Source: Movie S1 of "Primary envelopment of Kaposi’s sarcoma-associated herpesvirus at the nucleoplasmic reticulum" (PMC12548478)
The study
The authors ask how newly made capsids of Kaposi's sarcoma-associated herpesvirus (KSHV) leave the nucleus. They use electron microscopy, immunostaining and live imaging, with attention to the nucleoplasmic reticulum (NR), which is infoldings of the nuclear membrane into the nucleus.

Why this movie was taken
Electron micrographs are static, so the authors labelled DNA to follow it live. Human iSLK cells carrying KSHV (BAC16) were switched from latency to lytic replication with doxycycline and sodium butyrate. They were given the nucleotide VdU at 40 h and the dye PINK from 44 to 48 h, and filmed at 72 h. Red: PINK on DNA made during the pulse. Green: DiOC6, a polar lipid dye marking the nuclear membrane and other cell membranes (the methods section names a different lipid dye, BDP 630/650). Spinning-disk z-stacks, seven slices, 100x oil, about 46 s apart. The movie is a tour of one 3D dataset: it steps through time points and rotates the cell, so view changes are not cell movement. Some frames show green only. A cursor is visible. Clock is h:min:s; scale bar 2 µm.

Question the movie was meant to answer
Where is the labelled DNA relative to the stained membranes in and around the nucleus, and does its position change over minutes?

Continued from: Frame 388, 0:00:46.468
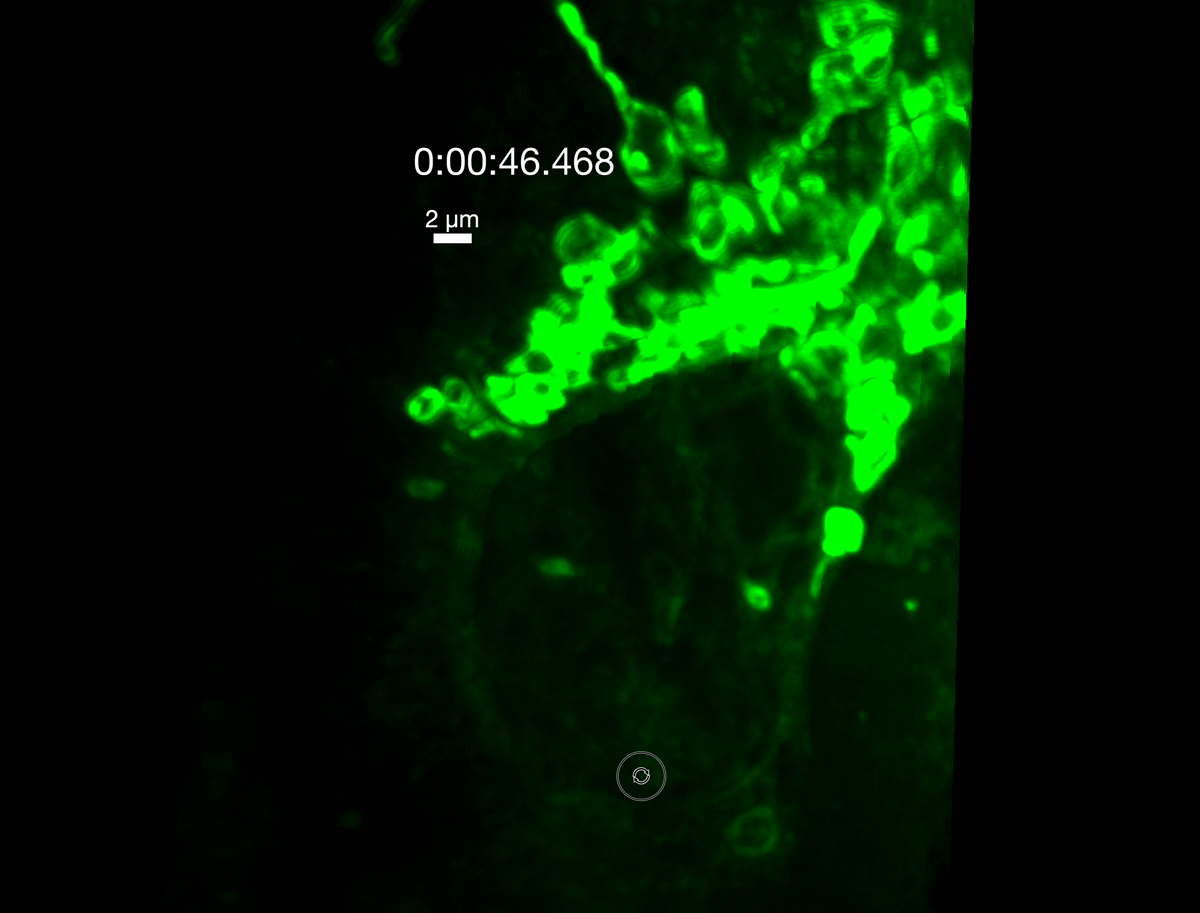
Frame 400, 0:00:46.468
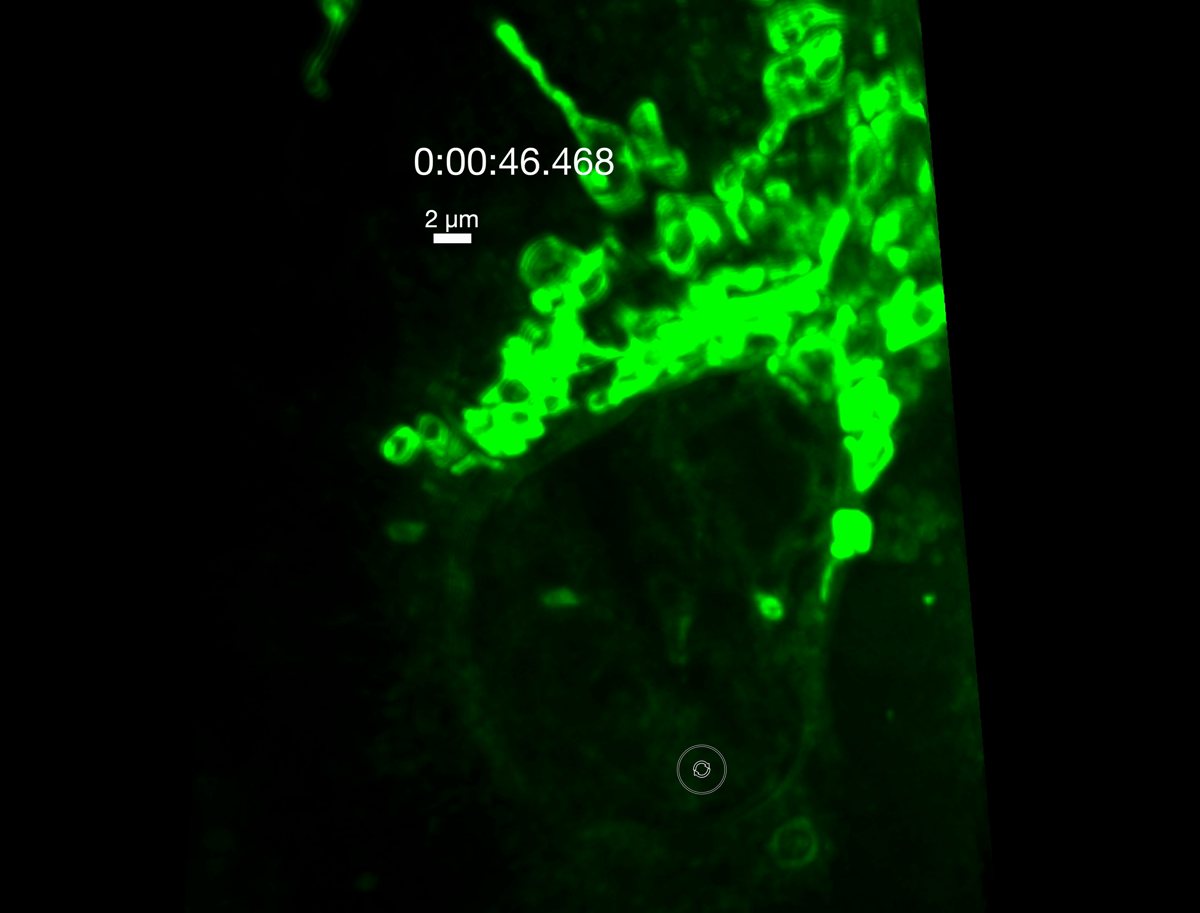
The cell is still held at 0:00:46.468, so neither its envelope nor its organelles have moved. The volume mostly swings within the plane of view and opens slightly. The clump's nuclear-facing edge loses its small steps, a rendering effect, and a short hooked tubule with a dark lumen reads more clearly there. That fits a band of tubular cytoplasmic organelles, probably mitochondria, packed along the nucleus.

The intranuclear spot farther from the strand again draws away from the small rings at the clump's end, more than from the other spot, and a dim cytoplasmic body just outside the rim recedes with those rings. Opening of the tilted view could explain this. The loop keeps its distance from the line joining the spots, so this step says nothing new about their depths.

The other spot keeps its gap from the strand. No stalk appears, so NR is unproven; PINK is still not shown.

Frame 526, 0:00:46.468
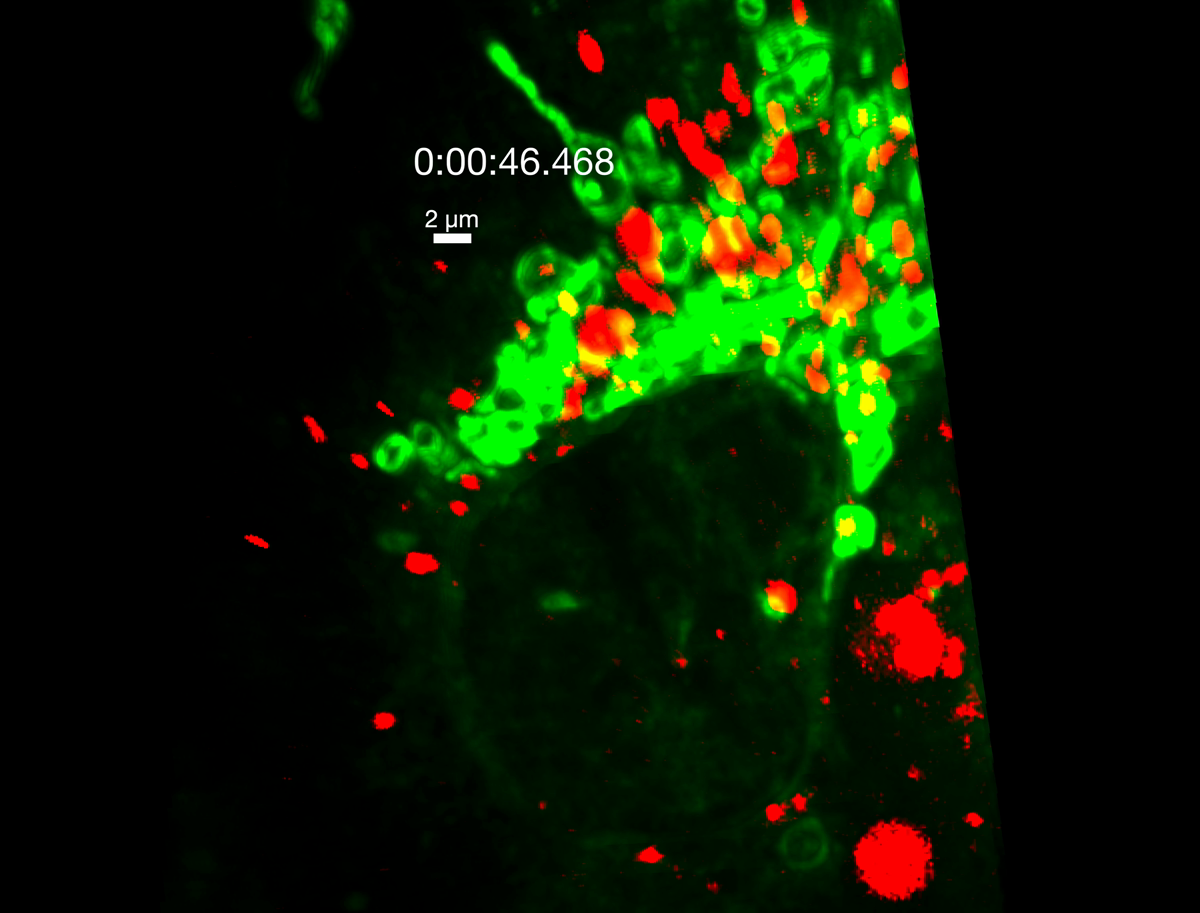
The cell is still held at 0:00:46.468; what changes is that PINK is displayed, so labelled DNA can be placed for the first time. Most signal lies outside this nucleus, as bodies from specks to about 5 µm among the perinuclear membranes. The nucleoplasm shows only specks, with no broad labelling as retained host DNA might give; in these reactivated cells host DNA synthesis is known to be disrupted in favour of viral replication (PMC7196651).

A PINK body about 2 by 1.5 µm partly overlaps the membrane spot nearer the envelope, and a speck sits at the loop's tip; the deeper spot has none. Viral DNA gathered at an NR infolding would fit, but so would a labelled cytoplasmic organelle over or under the nucleus.

KSHV capsids are only about 0.1 µm wide, so the larger bodies would have to be clusters of virus. Labelled mitochondrial DNA or trapped dye is also possible. The two large PINK masses in the dark, smooth-bordered area may be DNA in a neighbouring nucleus, or debris. One instant cannot show export.

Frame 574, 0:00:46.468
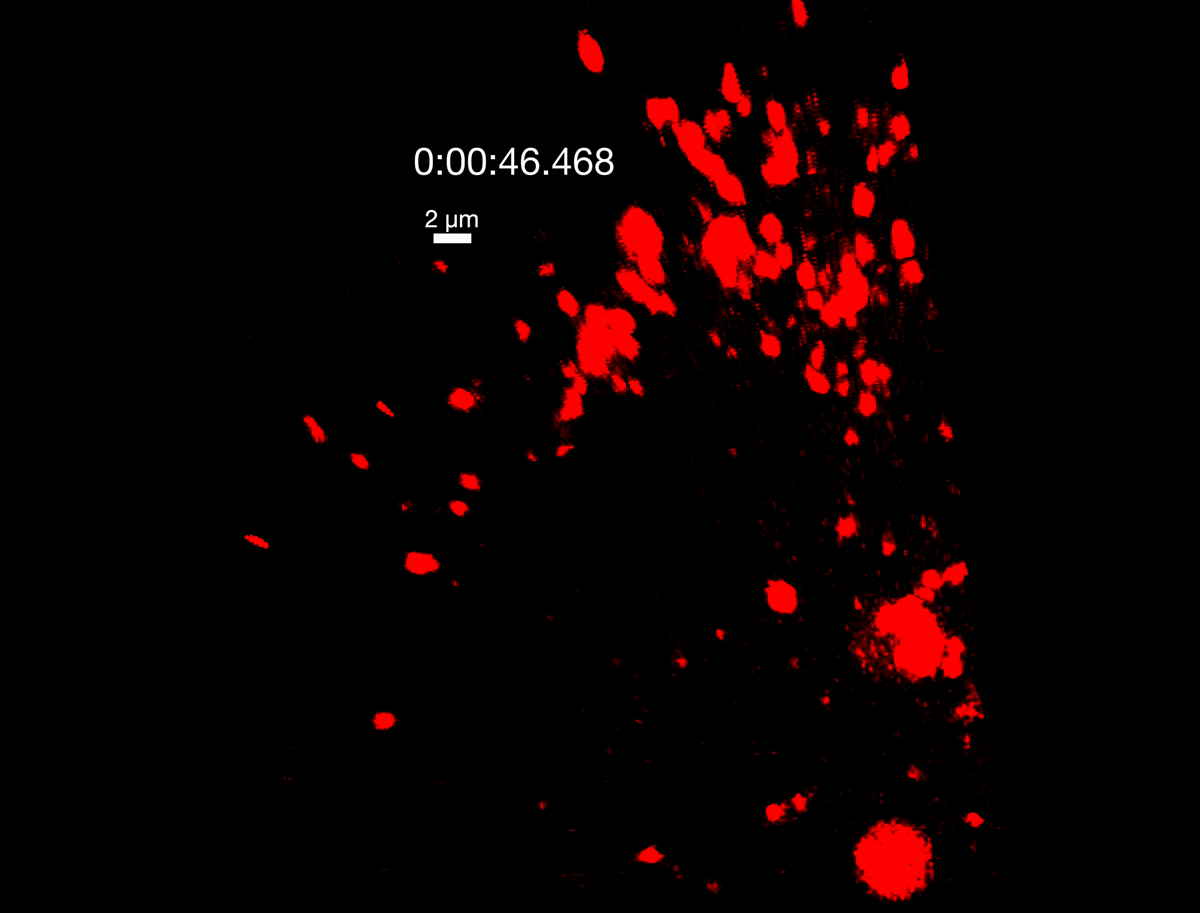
The cell is still held at 0:00:46.468, so no DNA has moved; DiOC6 is hidden and PINK is shown alone. Only a little PINK had been masked by the brightest membrane band along the nucleus: it covers about 10% of the band's middle stretch, against about 6% visible before. PINK is therefore not simply staining membrane or picking up DiOC6 signal. If that band is mitochondrial, so sparse a pattern gives labelled mitochondrial DNA little support as a general explanation, although several PINK bodies elsewhere do overlap bright membrane.

The PINK body near the envelope is a complete, compact oval, about 2 µm long, so its membrane spot covered only part of it. That fits a cluster of labelled virus against an NR infolding, or cargo in an organelle over or under the nucleus. The rest of the nuclear area holds only specks.

Among the perinuclear membranes, an elongated PINK body is about 5 µm long. Such shapes suggest aggregates or packed compartments rather than single capsids, but trapped dye remains possible.

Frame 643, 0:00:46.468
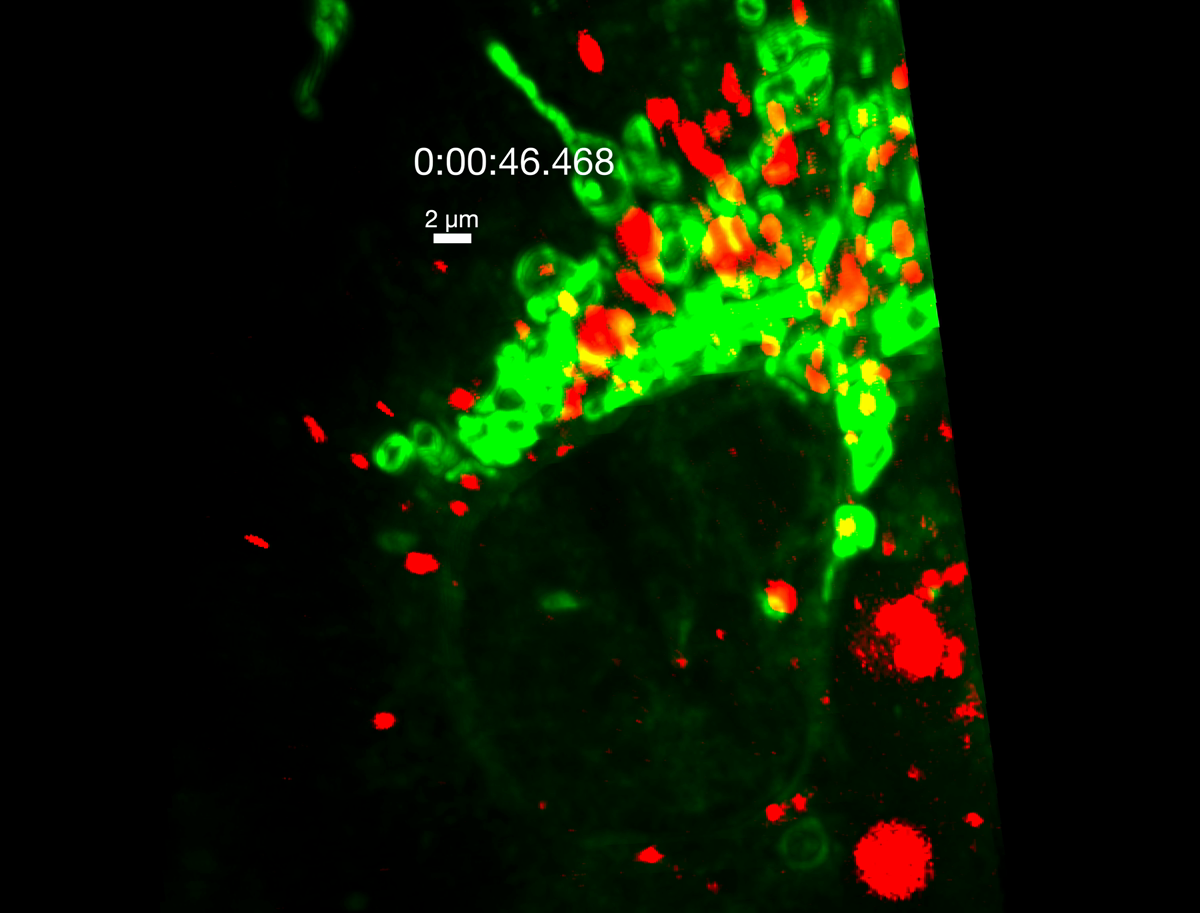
The cell is still held at 0:00:46.468, so no DNA or membrane has moved; DiOC6 is restored over PINK, so labelled DNA can be placed against membrane again. The compact PINK body inside the nuclear outline has DiOC6 over about half its area, on the side facing the nuclear interior, with dark nucleoplasm between it and the nearest envelope. DNA pressed against an NR infolding would fit, but so would a labelled organelle over or under the nucleus.

In the cytoplasm, PINK's relation to membrane is mixed. The rounded body beside the nucleus holds a PINK spot about 1 µm across within strong DiOC6 signal, the elongated body above it holds several, and a speck lies within one ring. These could be virus in vesicles, and labelled mitochondrial DNA is hard to dismiss here. The 5 µm PINK body overlaps membrane mainly at its nuclear-facing end, and the two largest masses beside the nucleus have almost no DiOC6, so they look less like membrane-enclosed cargo and could be debris or trapped dye.

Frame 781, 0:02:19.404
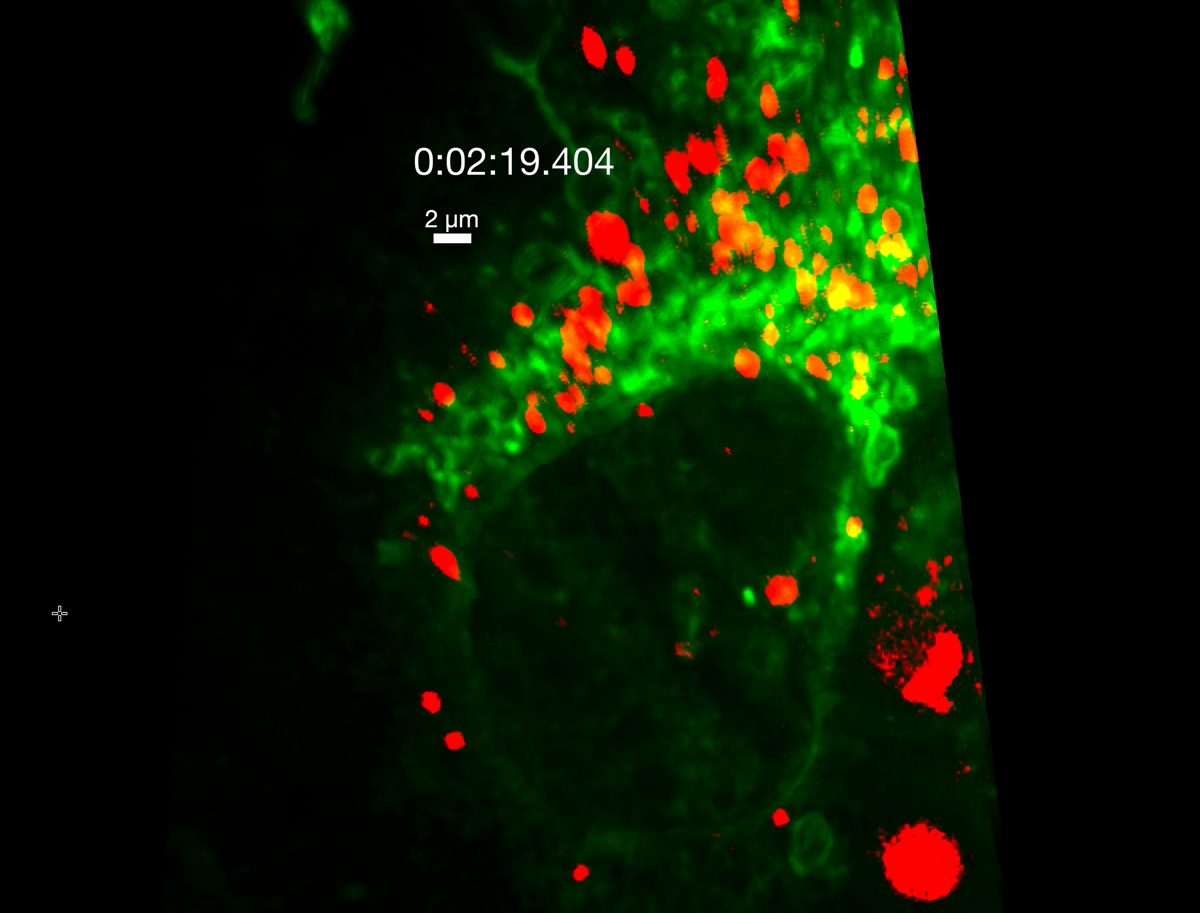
The cell finally moves on in time, to 1:32 and then 2:19, at the same view. Its brightest perinuclear organelles lose DiOC6: the area of brightest membrane falls by about 63% by 1:32 and 82% by 2:19, while the rim brightens. Partial mitochondrial depolarization, perhaps from light stress, would release dye this way; uniform bleaching fits poorly, but focal drift could contribute.

The deeper intranuclear spot loses about two-thirds of its signal and thins to a faint strand, so it may be an organelle or infolding partly leaving the sampled depth. The loop keeps PINK at its tip throughout.

The PINK body near the envelope barely moves. Membrane still caps one side at 1:32, but by 2:19 only dim DiOC6 overlaps it. A separate strand already lies on its inner side at 1:32, so the small DiOC6 spot 1.7 µm from the body's centre at 2:19 is probably that membrane, not the detached cap. No exit is seen.

Outside, the PINK spot of the rounded flanking body lies beyond that body at 1:32 and over membrane again at 2:19, suggesting mobile cargo. A tiny PINK speck just inside the rim at 1:32 is smaller at 2:19, its fate unknown. Other cytoplasmic PINK shifts by micrometres, though 46 s gaps prevent sure tracking.

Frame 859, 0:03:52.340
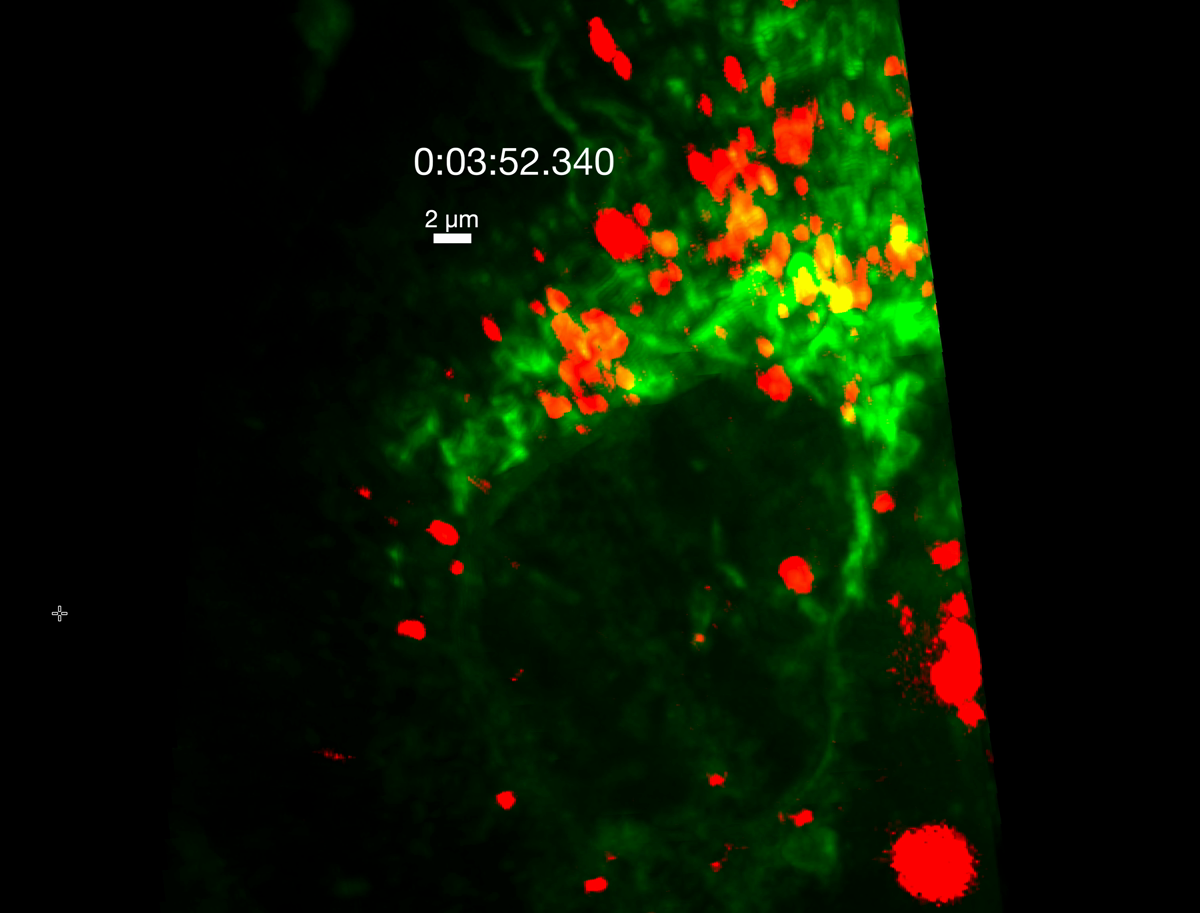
The nucleus keeps its labelled DNA inside while cytoplasmic PINK keeps regrouping. By 3:05 the envelope and nuclear texture drift about 0.5-0.8 µm. Between 3:05 and 3:52 the PINK body near the envelope and the speck at the loop's tip both shift about 1 µm toward the organelles, while the rim moves 0.2 µm or less, so drift of the nucleus does not explain this step. The speck travels with the tip as the loop shortens, as labelled DNA attached to that membrane would, although a changed sampling depth could mimic it. No exit is seen.

The small DiOC6 spot on the body's inner side becomes a thin strand. A short membrane segment is clearer between body and envelope, apparently meeting the rim; it could be a shallow infolding or overlapping cytoplasmic membrane.

Outside, the PINK spot in the flanking membrane reaches its outer edge by 3:05 and is clear of it by 3:52, while that membrane becomes a smooth strand. Mobile cargo fits better here than DNA fixed inside that organelle. The large body's tail breaks into separate pieces, and another group compacts near the nucleus.

The ring beyond the nuclear pole stays sharp to 3:05 and blurs only by 3:52. Focal drift may explain that late change, but less readily the earlier dimming, so depolarization remains open.

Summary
In KSHV lytic replication, viral DNA is copied and packaged in the nucleus. In herpesviruses generally, capsids then leave by budding through the inner nuclear membrane. This cell, at 72 h, keeps a traceable nuclear envelope with DiOC6-rich tubules and rings, probably mitochondria and ER, crowded against one side. Most of the movie turns one instant, 0:00:46, which shows that much of the organelles' apparent fusion is overlap and that the membranes within the nuclear outline lie at different depths. PINK, once displayed at that instant, lies mostly in the cytoplasm as bodies from specks to several micrometres. One compact body, about 2 µm long, and a few specks lie within the nuclear outline; the body touches a DiOC6 spot and one speck sits at the tip of a membrane loop.

By 0:02:19 the body's membrane cap is gone and the brightest organelles have lost much of their DiOC6 signal. By 0:03:52 cytoplasmic PINK has regrouped and one PINK spot has moved clear of its flanking membrane. In the last 46 s the inner body and the loop-tip speck shift about 1 µm while the rim hardly moves, so nuclear drift does not explain that step. No capsid budding or DNA exit is seen.

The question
The movie answers partly. Merged views at 0:00:46 place most PINK among the perinuclear membranes, with mixed overlap, and one body inside the nuclear outline beside DiOC6. The later frames show that positions change over minutes: cytoplasmic bodies regroup, and the inner body loses its membrane cap while staying about 1-2 µm from the rim. The steadiest association inside the nuclear outline is the PINK speck at the loop's tip, present at all five displayed times and moving with the tip.

Whether these membranes are NR is not resolved. The rotations at 0:00:46 show no stalk to the envelope, a short segment near the body seems to meet the rim only later, and seven slices cannot exclude organelles over or under the nucleus. With 46 s gaps and possible focal drift, the movie shows association and movement, but not export through NR.

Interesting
1. The brightest perinuclear organelles dim between 0:00:46 and 0:03:52, mostly by 0:02:19, while the rim holds or brightens. Mitochondria may be depolarizing and releasing dye; uniform bleaching fits poorly, and focal drift could contribute. Confidence is low to moderate. TMRM with a potential-independent mitochondrial marker, at lower light and with focus lock, would test this.

2. Many cytoplasmic membranes are rings with dark lumens at 0:00:46, some joined to tubules. Mitochondria may be swollen or ring-shaped from lytic infection, inducing drugs or dye. I am confident of the rings, less so of their identity. Mitochondrial and ER markers, correlative EM, and uninfected or uninduced controls would help.

3. Cytoplasmic PINK bodies far exceed a capsid of about 0.1 µm, and some regroup. They could be virus clusters in vesicles or assembly sites, degraded DNA in lysosomes, or trapped dye. Size is clear; content is unknown. Capsid, LAMP1 and viral-DNA FISH labelling, with no-VdU and polymerase-inhibitor controls, would separate these.

